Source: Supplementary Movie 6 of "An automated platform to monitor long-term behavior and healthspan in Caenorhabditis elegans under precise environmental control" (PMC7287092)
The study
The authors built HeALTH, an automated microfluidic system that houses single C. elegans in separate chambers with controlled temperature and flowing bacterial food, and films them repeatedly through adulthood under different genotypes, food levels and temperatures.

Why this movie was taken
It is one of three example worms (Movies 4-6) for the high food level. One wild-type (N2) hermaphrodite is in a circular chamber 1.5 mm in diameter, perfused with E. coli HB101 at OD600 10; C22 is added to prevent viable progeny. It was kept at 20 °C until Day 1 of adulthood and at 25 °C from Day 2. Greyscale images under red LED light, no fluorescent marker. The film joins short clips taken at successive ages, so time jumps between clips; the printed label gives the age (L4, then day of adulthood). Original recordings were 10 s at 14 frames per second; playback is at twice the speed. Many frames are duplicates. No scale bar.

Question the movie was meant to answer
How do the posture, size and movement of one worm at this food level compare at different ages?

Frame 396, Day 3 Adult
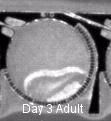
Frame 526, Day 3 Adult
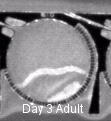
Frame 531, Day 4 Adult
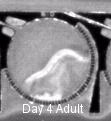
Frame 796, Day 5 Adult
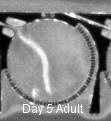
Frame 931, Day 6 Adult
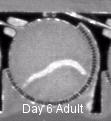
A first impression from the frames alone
Slow short-wave gait on Day 4, fast long-wave swimming on Day 5, in the same body and chamber. Seen: on Day 4 the bends travel slowly (about 0.6 cycles per second in the notes) with more than one wave on the body. On Day 5 the body beats at about 1.5-1.8 cycles per second with a long wave. Length is about 1.3 mm on both days. Established: mechanical load slows and shortens the undulation wave, and the authors link a shift from swimming to crawling-like movement to body size relative to the chamber. Size alone cannot explain a return to fast swimming a day later. Inference: local load (wall contact, the strands and clump present on Day 4 and mostly gone on Day 5) or an internal gait choice may switch the pattern. Daily frequency scores could then mix gait and ageing.

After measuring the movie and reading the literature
Worm bends slowly, then swims fast next day
In one filmed pair of days, an adult worm in a small liquid chamber bent slowly in short, crawling-like waves on Day 4 but beat about 2.6 times faster in longer, swimming-like waves on Day 5; why it changed is untested.

A nematode in water thrashes quickly in waves longer than its body; against resistance it bends slowly in shorter, tighter waves. The first reader saw the slow form on Day 4 and the fast form on Day 5 of one worm in one chamber. Tracing every available frame confirms this for that one pair of clips. Day 4: 0.59 Hz, wavelength 0.89 body lengths. Day 5: 1.56 Hz, 1.39 body lengths. Frame-block deletion ranges do not overlap and both peaks exceed shuffled-frame limits. Day 5 sits near the sampling limit and could be about 1.8 Hz, which would widen the gap.

The cause is untested. No movie here offers a logged flow pulse, a changed load or continuous filming. The full pattern was measured in no other movie (0 of 5), although frequency could not be tested in three. A weaker sign, a rise in movement between adult days at constant temperature, appears in 2 of 5 (Movies 1 and 2), and in neither of the two other worms at this food level. I set aside two further rises: one starts in a late larva that may have been in moulting lethargus, the other spans the temperature shift.

Among the reader's local causes, wall contact is not supported: an end was near the wall in 3% of Day 4 frames and 18% of Day 5 frames, by an approximate wall fit. The clump alone fails, because on Day 2 the same worm swam at 1.46 Hz with a larger one. The strands under the body on Day 4 are not excluded. Against a pure state change, the worm traces 7% longer on Day 4, which suits the authors' confinement account; but on Day 6 it is slow at nearly its Day 5 length.

Flow is the serious confound. The authors analysed constant-flow clips and clips just after a strong pulse, and I found no statement of which the movie shows. Their population average found no difference, which does not settle one clip.

The paper partly has this. It calls swimming frequency sporadic because worms do other things, plots speckled individual frequencies, and describes a swimming to crawling-like shift from confinement in review. I found no report of a return. The nearest opened paper describes spontaneous swimming/quiescence switching in chambers, and another the two wave patterns. What is left is one measured example and a caution that a daily 10 s score can mix behavioural state with ageing. Deciding test: hours-long filming around Days 3-6 with flow pulses logged.

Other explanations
1. Flow history, about 22%. The authors analysed constant-flow (~15 uL/min) clips and clips just after a 5 s pulse of ~275 uL/min; which sort each movie clip is, I found no statement of. A pulse could arouse the worm and help clear debris; static bright pixels fall from 143 to 6. Against: population raw movement did not differ between flow conditions (Supplementary Fig. 4 legend), an average that does not test one clip.
2. Confinement (the authors' account), about 13%. For: the worm traces 7% longer and slightly wider on Day 4. Against: Day 6 is slow at 71.6 px and Day 5 fast at 70.1 px; width is not resolved.
3. Debris or strands loading the body, about 10%. For: strands lie under the body on Day 4 and are gone on Day 5. Against: Day 2 is fast with more static bright area (336 px), though that clump is not under the whole body, so strands as such are not excluded.
4. Wall contact, about 3%: not supported. An end lies within 5 px of the fitted wall in 3% of Day 4 and 18% of Day 5 frames. The wall circle is a few pixels off vertically and midlines stop short of the tips, so this is approximate.
5. Aliasing or unequal playback, about 2%.

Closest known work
PMC6834590 (opened by passages), nearest: adults in microfluidic chambers switch spontaneously between swimming and quiescence; 500 um chambers give swimming and 110 um ones crawling-like motion. Same: reversible states, chamber size sets gait. Differs: switches are movement/quiescence over hours; gait differs between chambers.
PMC4277086 (opened by passages): low-viscosity swimming is faster, longer in wave and lower in curvature than crawling; reviews graded modulation by load and amine-dependent switching. Our Day 5 and Day 4 differ in the same three ways. Differs: the environment was changed by the experimenter.
PMC2834598, PMC7478975, PMC2430527: abstracts only. PMC3198358 could not be opened. A check found nothing closer.
Left as new: one measured example of a slow short-wave clip followed a day later by a fast long-wave clip in the same adult and chamber. No new mechanism.

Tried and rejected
Wall contact as the load (wrong direction, a check, approximate). Large clump as sole cause (Day 2 fast). Alias of the Day 4 rate (5.7 samples per cycle). Duplicates (none among kept). Frequencies in other movies: tracing often failed on coils or clumps, and sampling was too sparse in Movies 1, 2, 7, so those were compared only by moving-pixel counts. That measure finds the visible Day 2/4/5 movement but misses slow movement (0 on clips with some motion), is not registered for camera shifts, and its step is longer in Movies 1, 2, 7. Movie 5 Day 9 has more curvature change than Day 8 (1.66 against 0.55) but 0 moving pixels, so it was not counted. Static-bright counts include a still worm on Days 3 and 6.

